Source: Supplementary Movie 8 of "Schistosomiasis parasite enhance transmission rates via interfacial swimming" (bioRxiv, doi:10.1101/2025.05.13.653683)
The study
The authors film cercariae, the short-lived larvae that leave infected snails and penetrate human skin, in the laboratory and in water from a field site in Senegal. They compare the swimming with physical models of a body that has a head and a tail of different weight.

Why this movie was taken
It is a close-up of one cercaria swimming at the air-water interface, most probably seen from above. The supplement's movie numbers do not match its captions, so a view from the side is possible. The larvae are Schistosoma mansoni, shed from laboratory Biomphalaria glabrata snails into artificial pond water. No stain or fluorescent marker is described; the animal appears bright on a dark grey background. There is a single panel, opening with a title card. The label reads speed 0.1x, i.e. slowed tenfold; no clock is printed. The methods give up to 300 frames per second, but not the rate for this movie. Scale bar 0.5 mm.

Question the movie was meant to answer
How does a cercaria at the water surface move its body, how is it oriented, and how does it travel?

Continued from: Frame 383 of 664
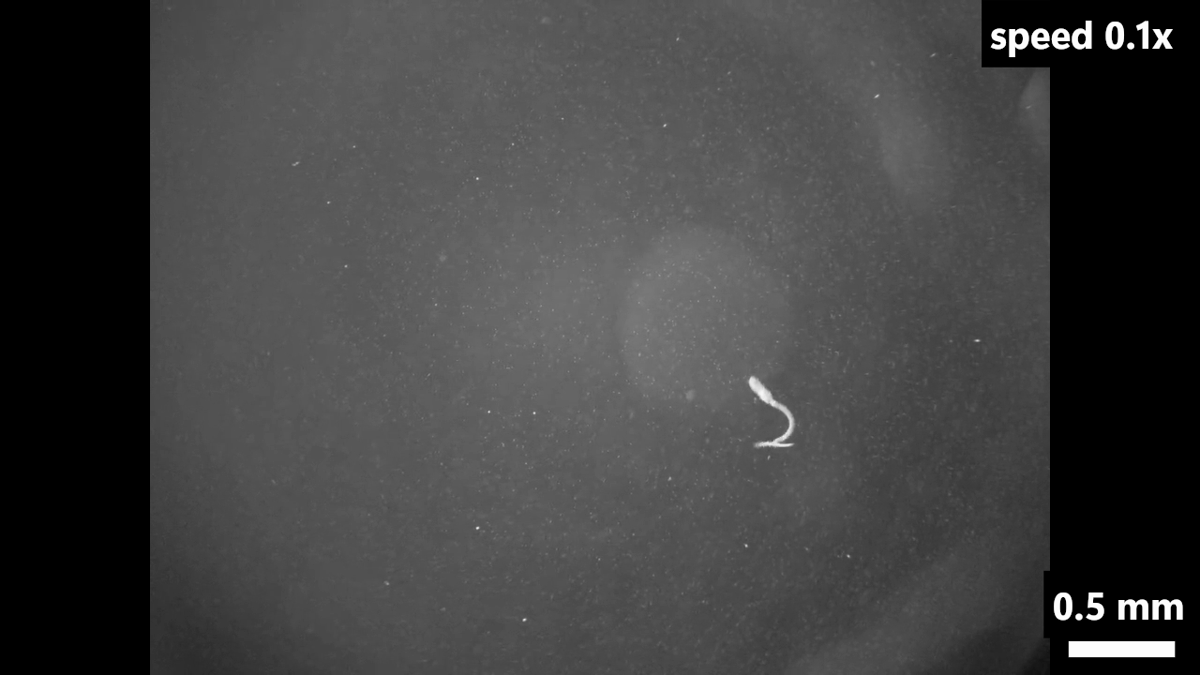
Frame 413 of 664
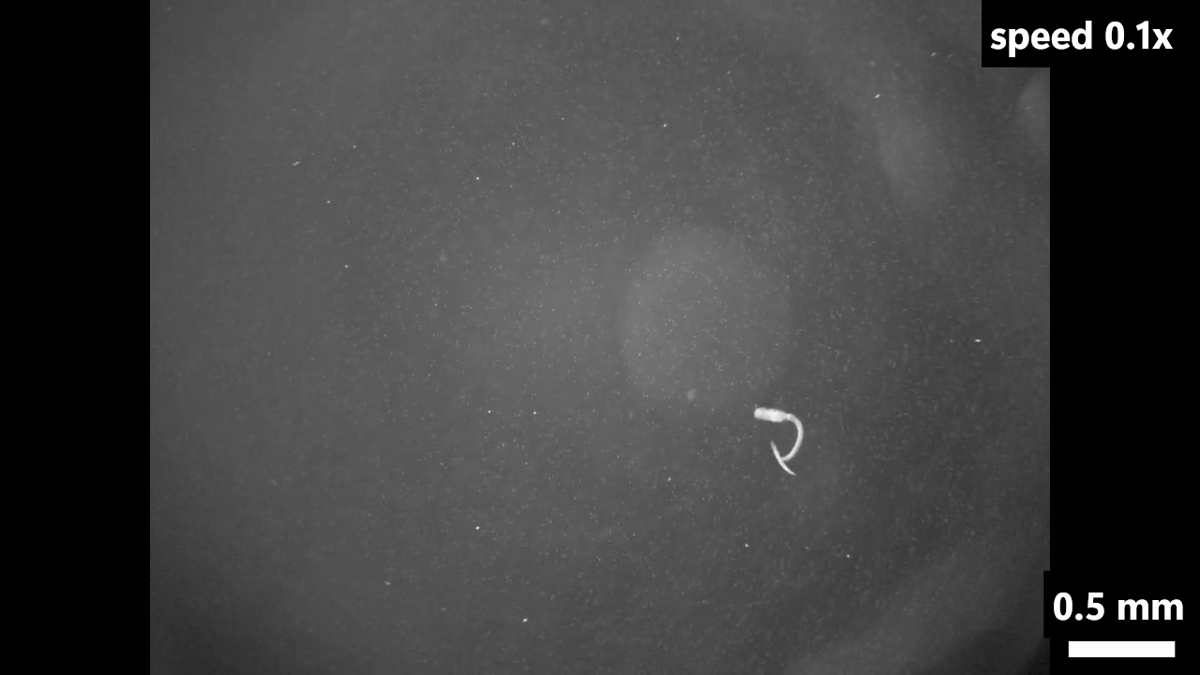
The cercaria's tail keeps up its alternating drive, carrying the larva furcae-first through a little over one stroke without a pause. Two successive stages of the same hook recur 25 frames later, one slightly more closed and the other slightly less open at its outer end, so 25 frames is a good estimate of the beat (12 Hz if all 300 frames per second were kept). Matched postures lie about 0.06–0.1 mm farther along, still consistent with the usual advance per beat.

The furcae again hold poorly. As the S-shaped tail closes into the opposite hook, they start broadside to the path yet slip back about 0.06 mm, not much less than the 0.08 mm that the head gains. Net thrust therefore probably comes from the whole headward-bending tail, with head and furcae modulating drag. As that hook reopens, the tail end gains about 0.1 mm and the head recoils about 0.05 mm, before the next closure draws the head forward again.

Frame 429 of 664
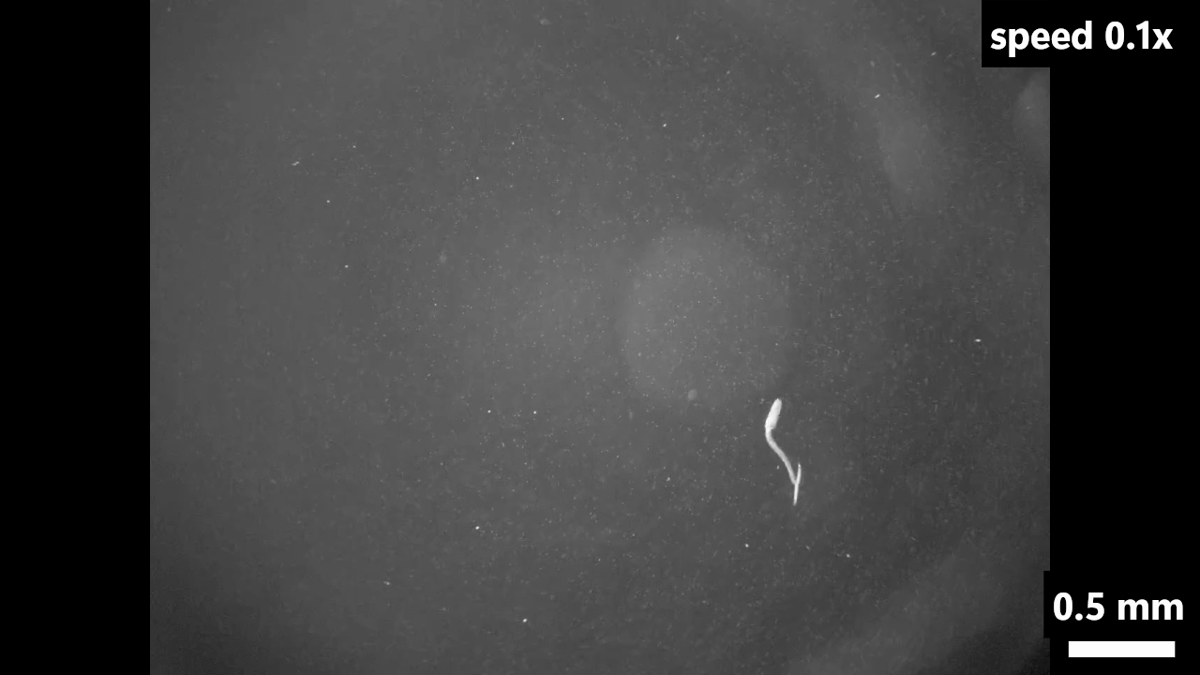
The cercaria's tail completes a little over half a beat, from one deep hook through the opposite hook and back open, still carrying the body furcae-first. Extension is quick: within 3 frames the opening hook drives the furcae forward about 0.09 mm while the head recoils about half as far. Compared with its near-mirror 13 frames earlier, the current S-shape lies 0.04–0.05 mm farther along, the usual half-beat gain. It also looks slightly less advanced, in keeping with half-strokes that differ a little in duration: this hook takes about 13 frames, the one before it about 12.

The closing stroke gives no moment of firm furcal hold. The tail end slips back about 0.05 mm as the furcae pass through broadside and a further 0.02 mm as they swing nearly into line with the path; it then reverses at once as the tail reopens. The head gains about 0.08 mm over the same closure. Slip at both furcal angles again suggests that the bending outer tail, not the furcae alone, sets the balance between the two ends. In the current frame the furcae are fairly close to end-on, which should ease their forward slide.

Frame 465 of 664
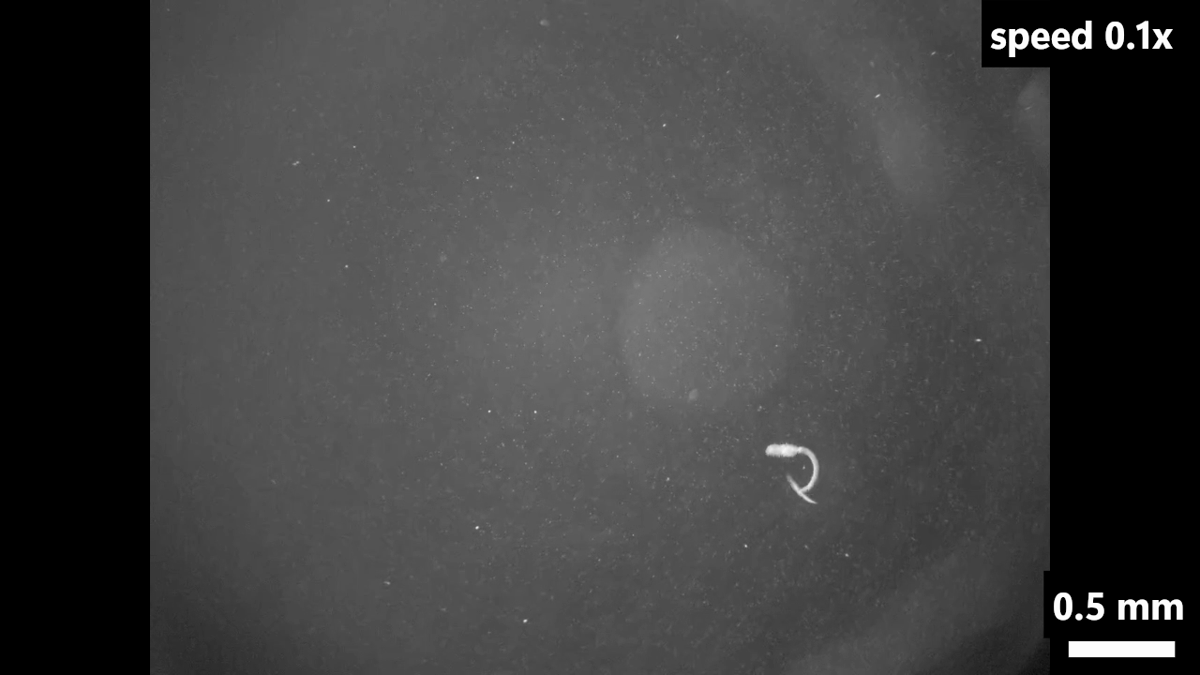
The cercaria's tail keeps beating and swimming furcae-first, but its rhythm has slowed a little. Postures 24 frames apart now lag clearly: where the earlier stroke had already straightened into an S, the later one is still hooked. The same hook returns after 30 frames only slightly further on, so this beat took about 27 frames (11 Hz if all 300 frames per second were kept), rather than 25. The pacing therefore varies by about a tenth; whether this is pacemaker drift, early fatigue or extra load is not visible.

Travel has not dropped: the body gains about 0.09 mm over the 30 frames, close to the usual stride. Much of the delay lies in one hook, which lasts about 15 frames instead of the usual 13, with its deep curl held longer.

Each of the two complete closures draws the head forward about 0.09 mm against 0.05–0.07 mm of slip at the tail end, so the furcal hold still leaks. The intervening extension is unusually strong, pushing the tail end about 0.11 mm forward while the head recoils about 0.06 mm.

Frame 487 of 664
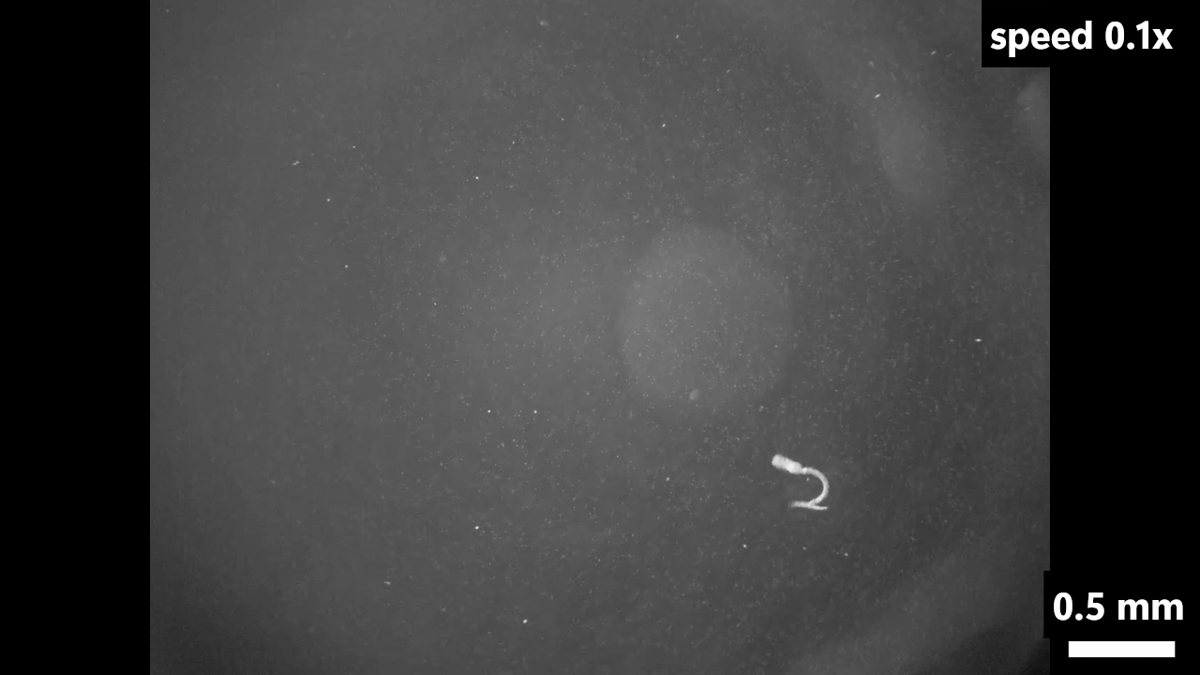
The cercaria's tail completes most of one more beat, still carrying the body furcae-first, and the slower rhythm persists. After 22 frames the hook is about as deep as before but at an earlier stage: it is still closing, with the furcae fairly broadside, whereas before it had begun to reopen. The beat therefore takes about 26–27 frames (near 11 Hz if all 300 per second were kept). Fatigue cannot be excluded from one slow stretch, but the body still gains about 0.08 mm in 22 frames, so the stride has not shortened.

The two ends move in bursts within the stroke. As the opposite hook opens, the furcae advance about 0.1 mm while the head recoils only about 0.04 mm. Over the next 3 frames both stay almost in place along the path, yet the head turns roughly 30° and a new bend appears near the furcae while the old one shrinks beside the head. This looks like the handover between opposed muscle sets, again running headward. The following closure draws the head forward about 0.06 mm, but the furcae slip nearly as far, so their early hold remains weak.

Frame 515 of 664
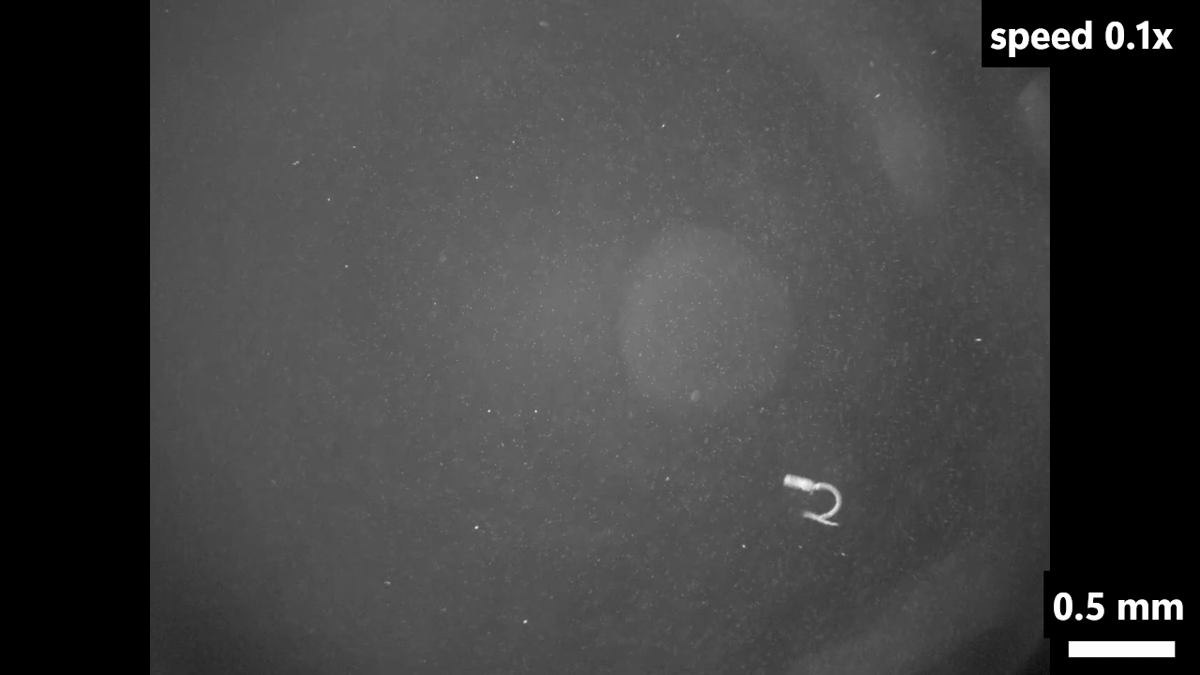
The cercaria's tail completes slightly more than one beat, still carrying the larva furcae-first, and this time its two half-strokes are almost equally long, about 13–14 frames each. From straight tail to deepest hook takes about 7–8 frames on either side. The hook that is usually the shorter has stretched to match the other, so the timing of the two muscle sets can shift from beat to beat.

The original hook is only slightly further closed after 28 frames, so the beat took 26–27 frames, about 11 Hz if all 300 per second were kept. The slow stretch has now lasted about three beats, yet the body still gains about 0.09–0.10 mm, which looks more like loose pacing than a failing drive.

During the fullest extension, tail and furcae come nearly into line, and the furcae advance about 0.1 mm while the head recoils about half as far. Streamlined furcae probably ease that slide. The following closure draws the head forward about 0.08–0.09 mm against roughly 0.06 mm of slip at the tail end, so the anchor still leaks.

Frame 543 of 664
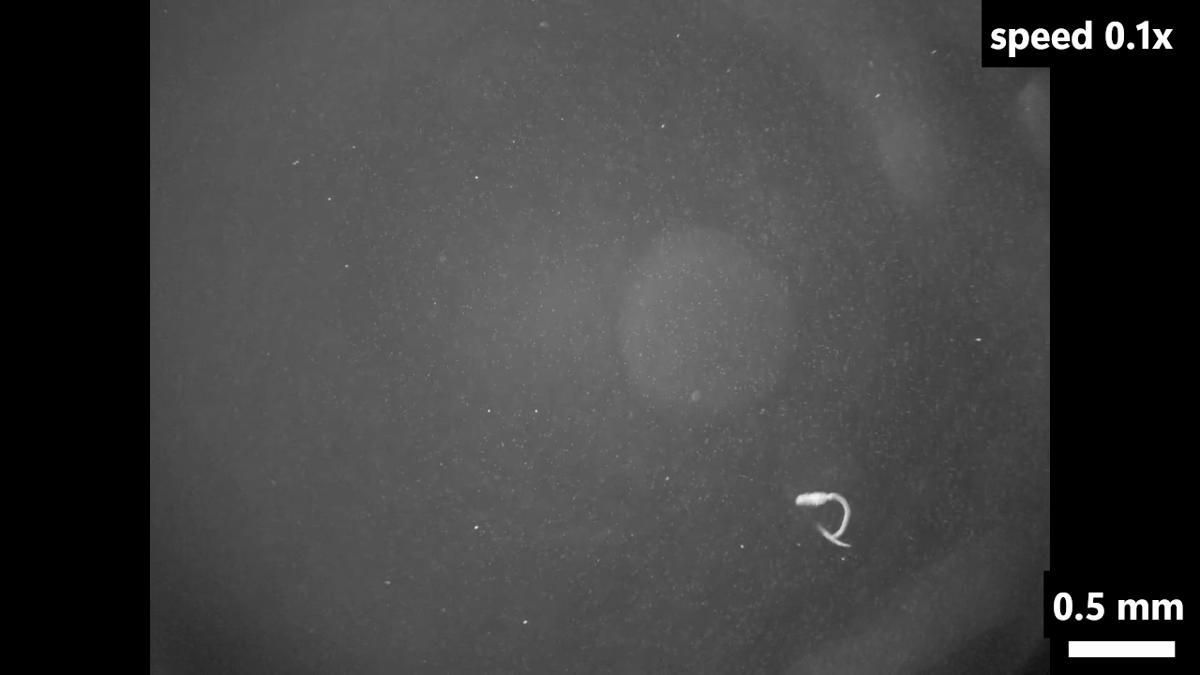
The cercaria's tail completes slightly more than one beat, still carrying the body furcae-first, and most head turning comes at the handover between opposite bends. Just after each extension the head swings roughly 60° within 4 frames while the new bend spreads from the furcal end, yet head and furcae shift little along the path, at most about 0.04 mm. This fits torque from the bending tail turning the head, though head muscle cannot be excluded.

Both reopening strokes again push the furcae about 0.1 mm forward against 0.03–0.05 mm of head recoil. The closures between them draw the head about 0.07–0.09 mm, with 0.05–0.06 mm of slip at the tail end on either side.

After 28 frames the hook is a little more open, with head more crosswise and furcae more nearly in line. It has just passed deepest closure, whereas before it was still closing, so the beat is back to about 25 frames (12 Hz if all 300 per second were kept). The slow stretch was therefore temporary, which argues against progressive fatigue. The gain remains about 0.1 mm.

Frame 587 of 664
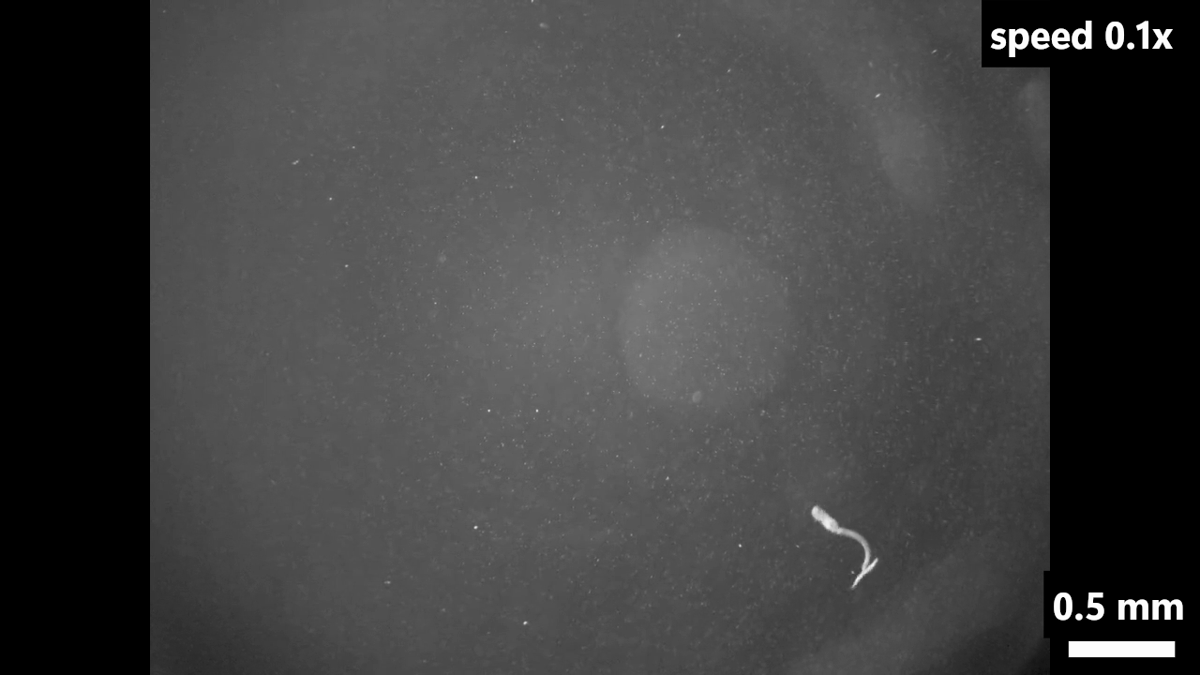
The cercaria's tail drives almost two more beats, still furcae-first and without a visible pause. Postures sampled 22 frames apart fall at an earlier stage each time: the same hook is deep at first, then slightly less closed, and now open with the furcae broadside, as in early closure. The beat therefore probably takes 25–26 frames, close to 12 Hz if all 300 per second were kept, and the body gains about 0.08 mm per 22 frames, the usual stride.

The opposite hook shows why depth alone can mislead. It looks shallower first and deeper 22 frames later, but the shallow one has a bend beside the head and a straightened outer tail, so it is probably reopening. This again fits a headward wave.

As the S-shape closes, the head gains about 0.08 mm against 0.05 mm of furcal slip; the reopening into the present hook pushes the furcae about 0.07 mm for little net head recoil. The motor shows no sign of fatigue.

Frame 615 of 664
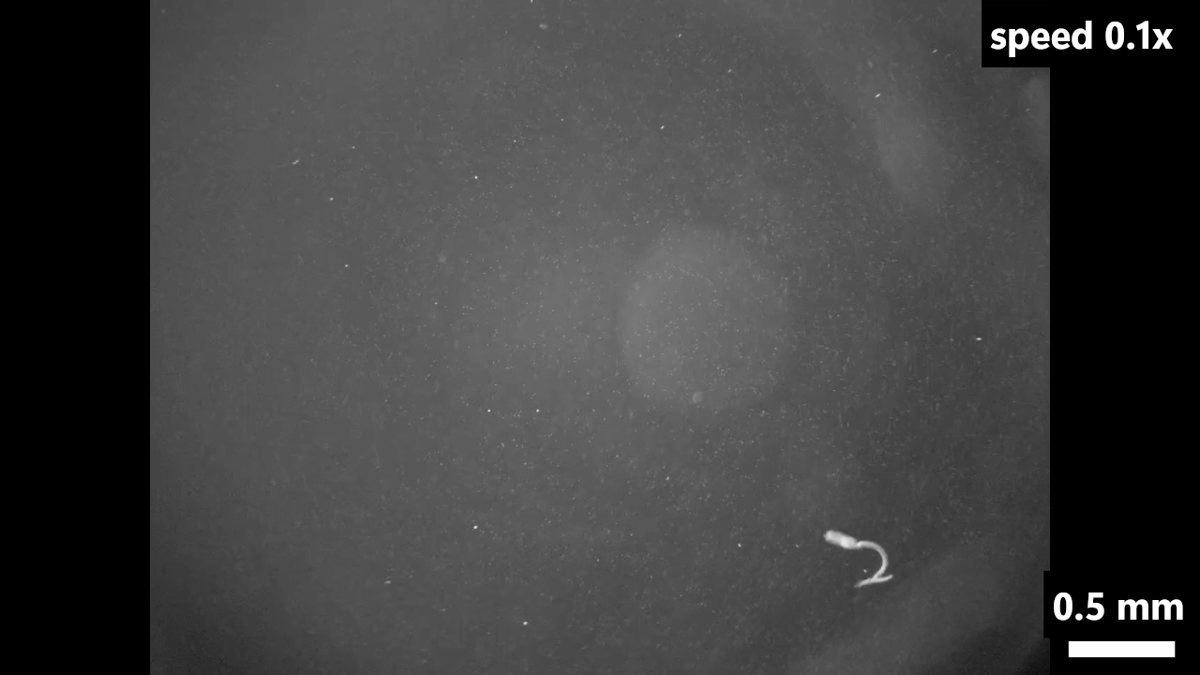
The cercaria's tail completes slightly more than another beat, still carrying the body furcae-first. After 28 frames the same hook is somewhat more closed, so the beat probably again takes 25–26 frames. The furcal end lies about 0.08 mm farther along, so the stride has not shortened.

The sharpest turning again comes at the handovers between bends. Within 5 frames of each extension, the head swings roughly 70–90° while the outer tail and furcae appear to turn by a similar amount the opposite way. This strengthens the idea that the head counter-rotates: at this scale the water's torques on the whole animal should nearly cancel, so one end's turning would be balanced by the other's without head muscle. Contact with the surface could add a torque of its own. The head swings about 60–70° to either side of the path, a little farther to one side, while the course itself keeps curving slowly: its heading has now turned by about 60° in all.

The furcae remain fairly close to end-on while each extension pushes them about 0.1 mm forward, with 0.03–0.04 mm of head recoil, then swing nearly broadside as the next hook forms. This again fits low drag during the advance, although they still slip when broadside.

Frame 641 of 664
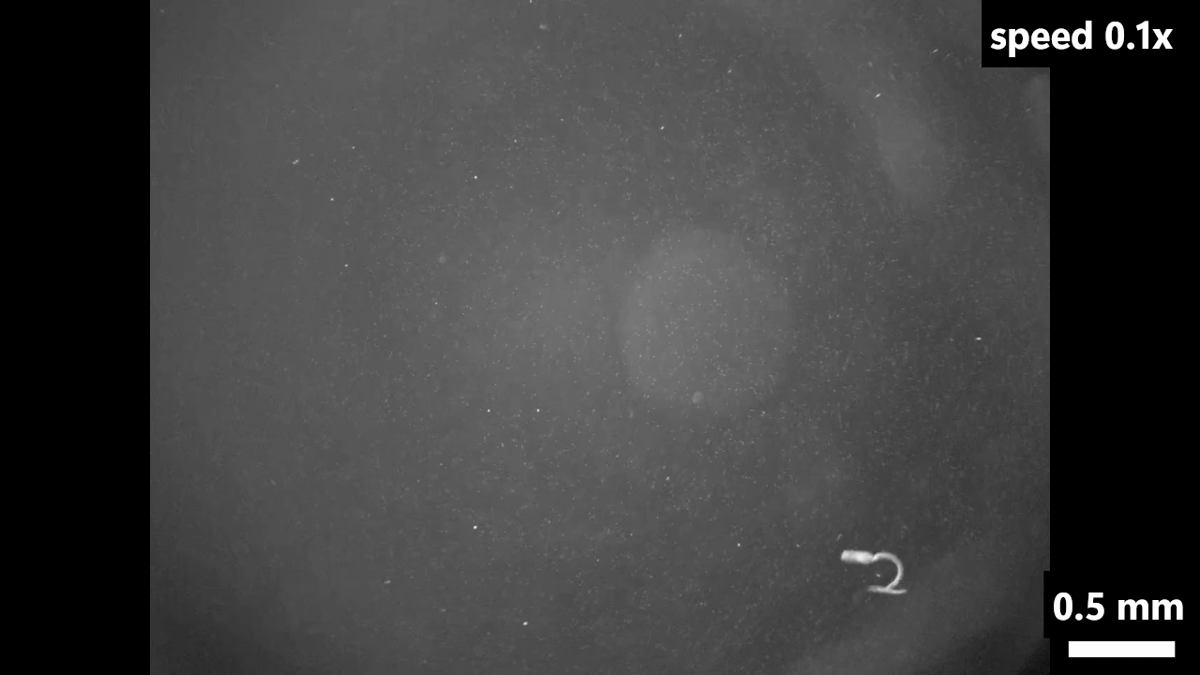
The cercaria's tail completes about one more beat, still carrying the larva furcae-first without a pause. After 26 frames the hook has returned at a slightly later stage, with the head more crosswise, so the beat took about 25 frames (12 Hz if all 300 per second were kept). The gain is about 0.1 mm. The opposite hook, halfway through, is close to its mirror image in shape but lasts slightly longer.

The two ends and the body as a whole tell different stories. Each opening pushes the furcae 0.09–0.13 mm forward for only 0.02–0.04 mm of head recoil, whereas in closure the head gains about 0.08 mm and the furcae slip back nearly as far. Yet the centre of the larva's outline advances mostly during closure, about 0.03–0.04 mm each time against 0.01 mm per opening, because closure draws in the bulky head. The head, lying steeply across the path as opening begins, probably resists recoil, although the bending tail must supply thrust throughout. As the opposite hook opens, its bend lingers beside the head while the outer tail straightens, so the headward wave persists.

